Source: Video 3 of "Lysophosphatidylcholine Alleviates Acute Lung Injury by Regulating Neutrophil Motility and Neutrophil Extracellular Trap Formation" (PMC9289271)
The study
The authors give mice lipopolysaccharide (LPS) to produce a sepsis-like inflammation, treat some with the lipid lysophosphatidylcholine (LPC 18:0), and examine what neutrophils do in the lung and in culture.

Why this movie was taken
To look at neutrophils in the lungs of live, anaesthetised LysM-GFP mice by two-photon intravital imaging, 48 h after intraperitoneal LPS (10 mg/kg). Left panel: LPS, the group without LPC. Right panel: LPS + LPC, with LPC (10 mg/kg) injected under the skin four times at 12 h intervals, beginning 2 h after LPS. Green: GFP-expressing cells, labelled neutrophils. Red: Texas-Red dextran (70 kDa) injected into the blood to show blood flow. The printed clock runs from 00:00 to 25:00, probably minutes and seconds, over 26 frames, so about 1 min apart. The scale bar has no printed value; it is 50 µm in the matching figure.

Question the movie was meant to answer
How do the number, grouping and movement of neutrophils in the inflamed lung compare between mice with and without LPC?

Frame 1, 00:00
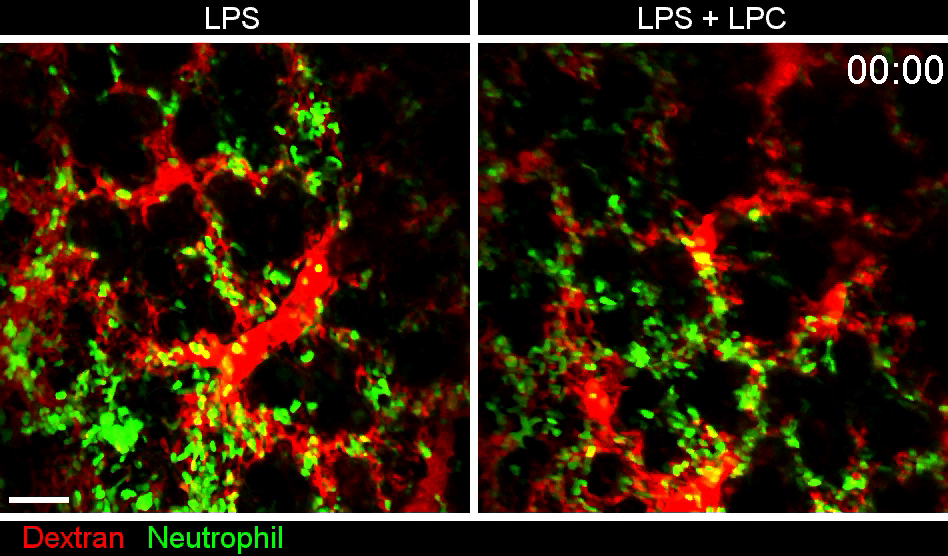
The lung's gas-exchange surface is a sheet of capillaries wrapped around air sacs. The dextran fills the larger vessels and the mesh of fine capillaries, leaving the alveoli as rounded dark spaces. These capillaries are often narrower than a neutrophil (about 5.6 µm in LPS-treated mice, PMC13419584), so neutrophils must deform to pass and a marginated pool lingers there. From other work, activated neutrophils stiffen and lodge in lung capillaries, where their retention can reduce flow (kidney-injury model, PMC12077900); in culture the stiffening can be brief (PMC13663560), so adhesion or crowding may matter more by 48 h. LysM-GFP marks neutrophils brightly, and some monocytes and macrophages more weakly.

At 48 h after LPS, both lungs hold many neutrophils, mostly along the alveolar walls, with some overlapping the dextran of larger vessels. In the LPS lung they crowd a vessel's branching end and nearby septa, and one group has merged into a mass roughly 40 µm across, too large for one cell and containing little visible dextran. It could be an intravascular aggregate or cells gathered outside the vessel; overlap in depth cannot be excluded. In the LPC-treated lung, neutrophils are still plentiful but sit more as single cells and small groups. One still field per condition cannot show movement or establish a treatment effect; the coming minutes will test whether cells are arrested, crawling or passing through.

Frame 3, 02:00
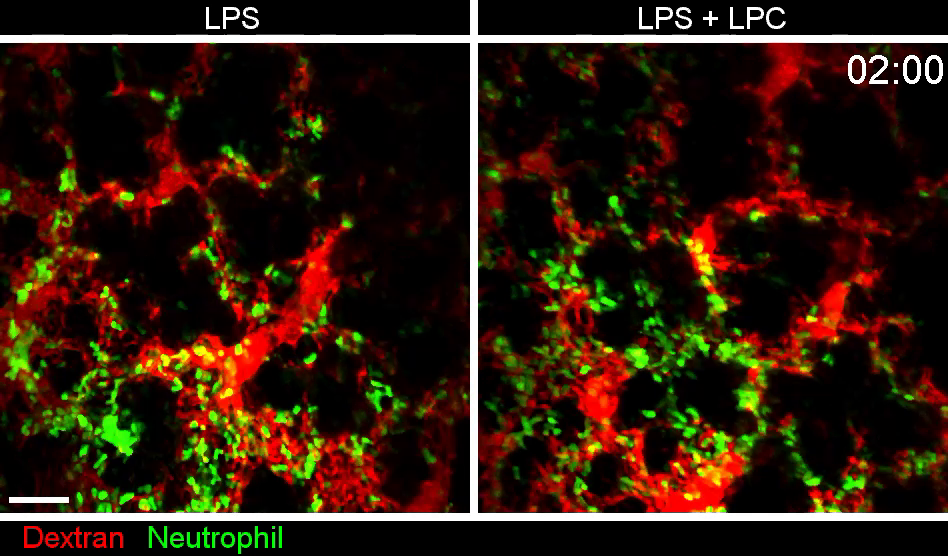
Many neutrophils are being held in place in both lungs. In the LPS lung, the large mass stays at the same septal site for two minutes, as do the small group on the alveolar wall beyond the vessel and a lone cell beside it. In the LPC-treated lung, groups along the vessel and around the neighbouring alveolus also persist. A freely carried neutrophil would cross a capillary segment in seconds, so these cells are probably adherent or mechanically trapped. Retention alone therefore does not separate the treatments. Cells swept through between minute-spaced samples would be missed.

The mass persists with little dextran inside, which makes a chance overlap of passing cells unlikely but does not show whether it lies in a vessel. The LPS lung's fading upper cluster is not evidence of dispersal, and its newly visible lower capillary mesh is not evidence of reperfusion: the large vessel's outline changes too, so the tissue probably shifted in depth.

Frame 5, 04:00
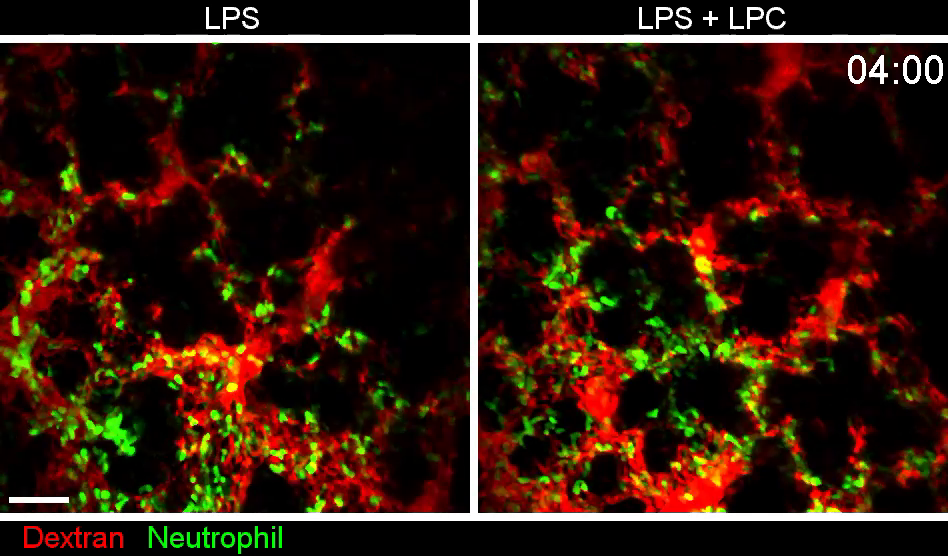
Neutrophil retention continues in both lungs, now for four minutes at several sites. In the LPS lung the large mass keeps its place on the septum, but its outline becomes more lobed, with cell-sized bumps at its edge. That supports a packed group of many neutrophils; the cells may be shifting against one another, or a slightly different level of the group is being sampled. A smaller group on the septum beside the large vessel fills out, while its neighbour farther along the alveolar wall fades.

The largest change is that the neutrophils visible in the LPS lung shrink from about 11% of the field at 00:00 to 6%, against 7.5% to 6% in the LPC-treated lung. In the LPS lung the vessel's arm dims and narrows over the same minutes, fine capillaries appear around its branch point and the tissue slides by about 4 µm, so a depth change explains the loss better than departure of cells, constriction or lost flow. An early excess of neutrophils in the LPS field therefore cannot be taken as a count for the lung. In the LPC-treated lung, vessel-side and septal groups stay largely in place, some dimmer, with no clear dispersal. Neither lung yet shows obviously more mobile neutrophils.

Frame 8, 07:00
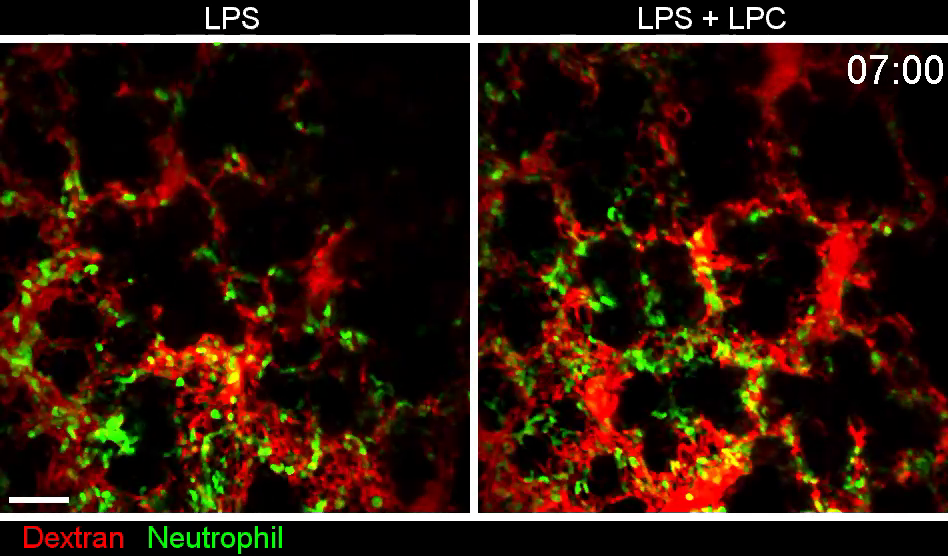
Neutrophil retention still dominates in both lungs, now for seven minutes at the most stable sites. In the LPS lung the large mass holds its septal position with a lobed edge and gains no clear dextran inside, as expected of cells bound to one another or to the vessel wall, though a group outside the vessel would look the same. In the LPC-treated lung a lone septal cell and small groups lining the alveoli also stay put.

The clearest neutrophil change is in the LPC-treated lung, where a bright, compact signal over a narrow vessel gives way to several smaller profiles along it, while the group just beyond remains. Cells may be crawling or being replaced there, but no single cell can be traced.

A nearby larger vessel in that lung, only dimly marked at 04:00, fills with dextran by 05:00 and stays filled. The field does not slide sideways and the other large vessels keep their signal; a faint distant septum becomes clear only a minute later. Plasma may have re-entered the segment, or this part of the lung may have moved slightly in depth, and the movie cannot separate the two. Greater neutrophil mobility with LPC is still not shown.

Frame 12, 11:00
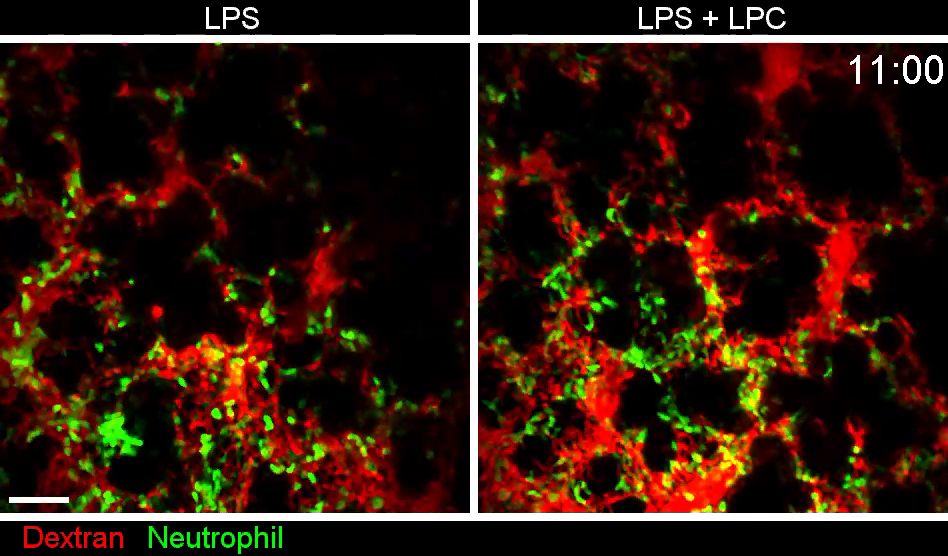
Neutrophils in the LPC-treated lung now appear to rearrange locally while remaining in the septa. On the wall between two neighbouring alveoli, a smeared group resolves by 09:00 into several short, elongated profiles, which keep changing arrangement and are dimmer by 11:00. Below it, at a septal junction, a broad group draws into a more compact bright focus, and elongated cells become clearer on the next septum down. The adjacent large vessel keeps its outline, so a depth shift alone explains this less well than earlier changes; cells are probably crawling or squeezing along capillaries, although no individual can be followed securely. A curved cell on the alveolar wall above barely moves, so retained and shifting cells coexist.

In the LPS lung, the large mass holds its site for an eleventh minute, still lobed and without clear dextran inside, which fits durable cell–cell or wall adhesion. Scattered neutrophils around it also change arrangement, so movement is not unique to LPC. The more persistent contrast is grouping: the LPC-treated field has clusters too, but none as large and solid.

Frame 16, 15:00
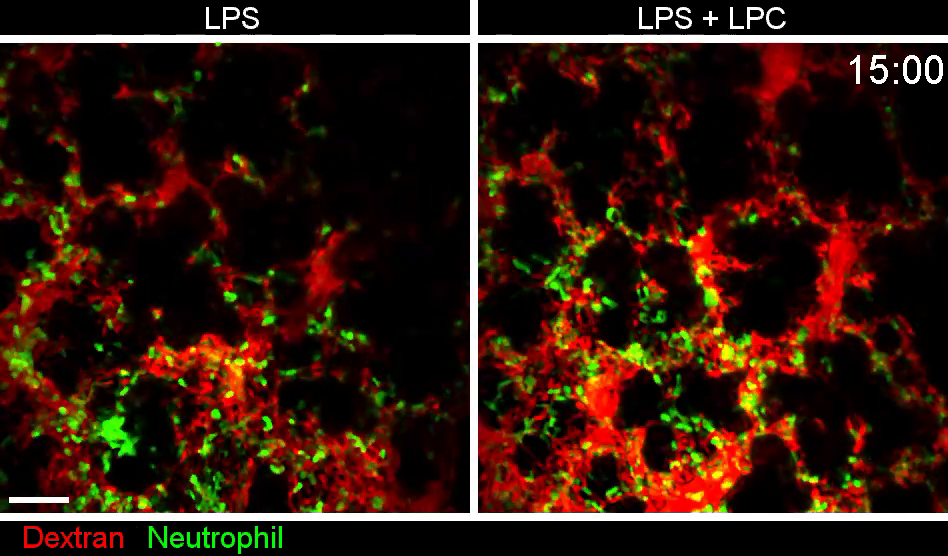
Neutrophils remain lodged in the walls of both lungs, with slow local shape changes and no clear release into the blood. In the LPC-treated lung, from 11:00 to 14:00, cells in the septum between two neighbouring alveoli shift into a short chain of elongated and looped profiles, probably neutrophils bending along the capillary mesh. The curved cell on the wall above and the bright group at the septal junction below barely move. At 15:00 dextran appears in capillaries among the chained cells while the neighbouring vessels keep their outlines; plasma may have reached them, but a small local depth shift could look the same.

In the LPS lung, the mass pushes a thin process over the adjoining air space. Its tip advances about 9 µm between 11:00 and 13:00 and the process is gone at 14:00, while the solid core stays on the septum. A neutrophil at the edge probably extended and then withdrew or left the plane, so the aggregate is not inert.

Nearby, a small isolated dextran spot, roughly 8 µm wide, carries no GFP until 14:00 and overlaps GFP at 15:00. The surrounding field hardly changes in that minute, so a neutrophil has probably entered a capillary seen end-on. The grouping contrast holds; a difference in speed remains unproven.

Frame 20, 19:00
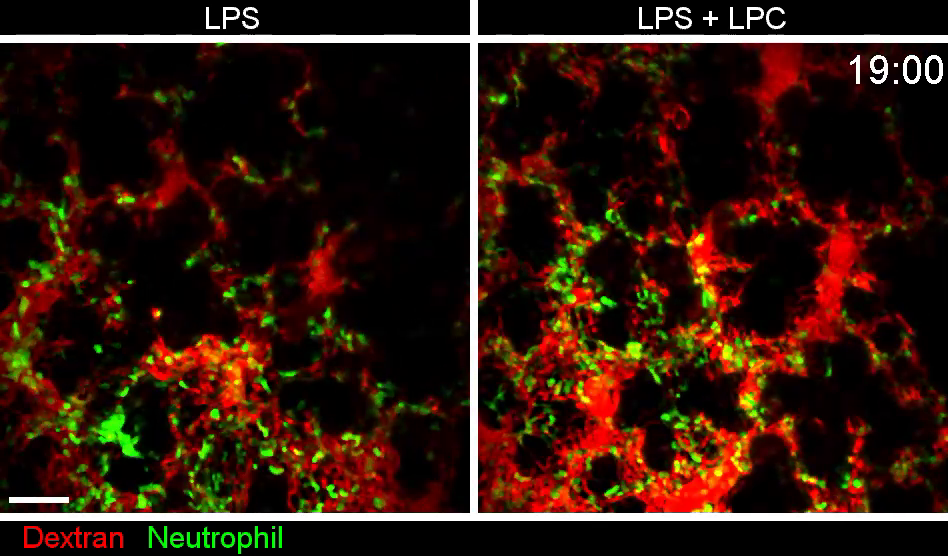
Neutrophils in both lungs are still mostly held in the alveolar walls, with small local movements rather than wholesale release. In the LPC-treated lung, a compact group at a vessel-side septal junction loosens into smaller profiles after 15:00. Just below the bright junctional group, a neutrophil that was faint at the start of this interval becomes distinctly elongated by 17:00 and then stays nearly fixed to 19:00, probably stretched along a narrow capillary and lodged there. The curved cell, the bright group and the cells looped through the inter-alveolar septum keep their places, so shifting and arrest continue side by side.

In the LPS lung, the mass keeps its core for nineteen minutes, but by 17:00 a lobe on its lower side is set off by a narrow waist, and it is fuller by 19:00. The main vessels and air spaces change little over these steps, so adherent cells rearranging at the edge are the likelier cause, although capillaries newly visible on the facing wall allow a small depth shift. At the dextran spot near the air-space edge, the GFP signal persists from 15:00 to 19:00, as expected of a neutrophil arrested in that capillary. The grouping contrast persists, without evidence that LPC makes individual cells faster.

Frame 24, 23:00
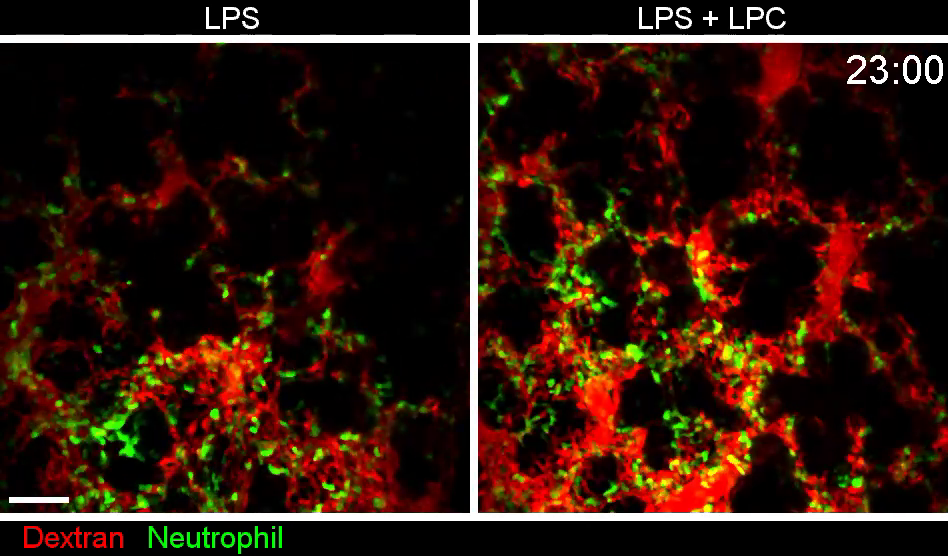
The large neutrophil mass in the LPS lung looks less solid, although its cells stay together on the same septum. From 21:00 to 23:00 its compact core resolves into lobes and short strands along the wall of the neighbouring air space, with gaps between them. Adherent neutrophils may be loosening or crawling apart, but no cell can be followed away. Dextran-filled capillaries and more neutrophils cover the upper part of that air space, mostly between 21:00 and 22:00, while a distant vessel fades more slowly, so a depth shift probably explains much of the change. The earlier "solid core" may therefore have partly reflected the level sampled. At the nearby dextran spot GFP remains while the dextran weakens, consistent with a lodged neutrophil taking up the lumen.

In the LPC-treated lung, the bright septal group persists while the neutrophil chain between the two alveoli thins and more dextran shows among its cells. Between 22:00 and 23:00 a dextran-filled capillary mesh, with few neutrophils, appears over one end of a lower air space, probably another level of the alveolar wall. The LPS aggregate is now no thicker than the largest LPC group but still covers about twice its area; faster movement with LPC remains unproven.

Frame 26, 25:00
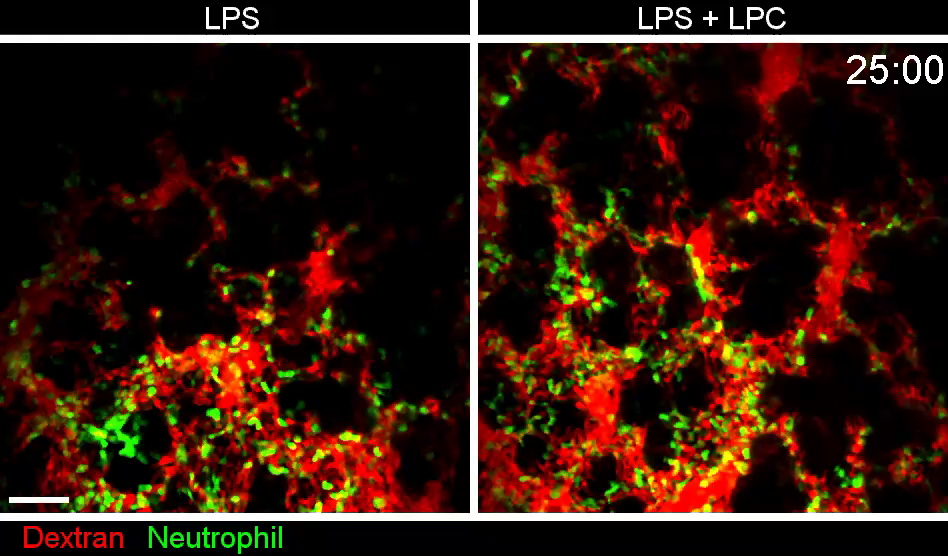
Neutrophils remain held in both lungs at the end of the recording. In the LPS lung, the large group stays on its septum as a bright, branched mass with little dextran inside, and its lobes look more joined than at 23:00. The loosening suggested then was therefore not the start of dispersal. A short rod-shaped neutrophil beside the neighbouring air space also barely moves, consistent with lodging in a capillary. Dextran and neutrophils brighten together around the branching vessel while a distant vessel fades, so continued depth change is likelier than new recruitment or reperfusion.

In the LPC-treated lung, many neutrophils appear at 24:00 on the capillary mesh that surfaced over the lower air space, and dextran there strengthens too. Their joint, one-minute appearance again suggests that more of the alveolar wall has come into view. Separate neutrophil profiles on a vessel's edge become one elongated streak by 25:00; cells may be aligning or crawling along its wall. The bright septal group below persists.

Over 25 minutes, the LPS field keeps one unusually large aggregate, whereas the LPC field has smaller, more scattered groups. Visible neutrophils end at about 4% of the LPS field and 7% of the LPC field, reversing their starting order, so no LPC-related fall in number is shown. Neither is faster movement, and one field per condition cannot establish a treatment effect.

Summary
The lung's alveolar capillaries are often narrower than neutrophils, so cells must deform to pass (PMC13419584). In other work, activated neutrophils stiffen and lodge there and can reduce capillary flow (PMC12077900). At 00:00, 48 h after LPS, neutrophils crowd the alveolar walls of both lungs. In the LPS lung, a mass roughly 40 µm across, probably many packed neutrophils, keeps its septal site for all 25 minutes. It becomes lobed by 04:00, extends a process over the adjoining air space from 11:00 to 13:00 that is gone at 14:00, gains a lower lobe by 17:00, looks looser at 23:00 and is branched but joined at 25:00, consistent with lasting adhesion and active edges. In the LPC-treated lung, smaller groups and single cells also persist. Septal cells there change shape and arrangement from about 09:00 to 15:00, probably by crawling or squeezing through capillaries, while a curved cell and a junctional group barely move. Dextran appears suddenly at several sites there (05:00, 15:00, 23:00), but local depth shifts cannot be separated from restored flow.

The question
The movie answers this partly. Grouping differs most clearly: the LPS aggregate covers about 400–900 µm² throughout, against at most about 260 µm² for the largest compact group in the LPC-treated lung, although by 22:00 it is no thicker. Number is unresolved: visible neutrophils fall from 11% to 4% of the LPS field, mostly in the first five minutes as the tissue shifts, but change only from 7.5% to 7% with LPC, so the order reverses. Movement shows no clear difference among retained cells. From 07:00 to 22:00, 46% of neutrophil signals in each lung still have a signal within 3 µm six minutes later, against about 5% by chance, so many cells are held in both. Minute-spaced sampling would miss fast transit. One field per condition cannot establish an LPC effect; more mice, depth-corrected counts and faster cell tracking are needed.

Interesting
The LPS aggregate contains little visible dextran from 00:00 to 25:00. It could plug a capillary or lie outside the vessel, as in neutrophil swarming. Its process over a dextran-free air space at 11:00–13:00 leans toward some motile cells outside the blood, but depth overlap is possible. I am confident it persists, but not where it lies. Endothelial labelling with z-stacks would locate it; platelet and extracellular-DNA labels would test what holds it together.

The air spaces stay largely dark in both lungs, so 70 kDa dextran does not visibly flood them. The barrier may still hold large molecules despite heavy neutrophil retention. I am moderately sure: one small alveolus in the LPC-treated lung brightens faintly, which could be slight leakage or out-of-plane capillaries. Lavage measurements and a smaller tracer would test this.

In the LPS lung, a small dextran spot at an air-space edge, seen as part of a capillary mesh at 00:00 and isolated from 02:00, carries no GFP until 14:00, gains it at 15:00 and keeps it to 25:00. A neutrophil probably entered a capillary seen end-on and stayed at least ten minutes; the dextran weakens at 21:00–24:00, as if the cell filled the lumen. My confidence is moderate, because a phagocyte carrying dextran or a small depth shift could look similar. Macrophage labelling and z-stacks would distinguish these.

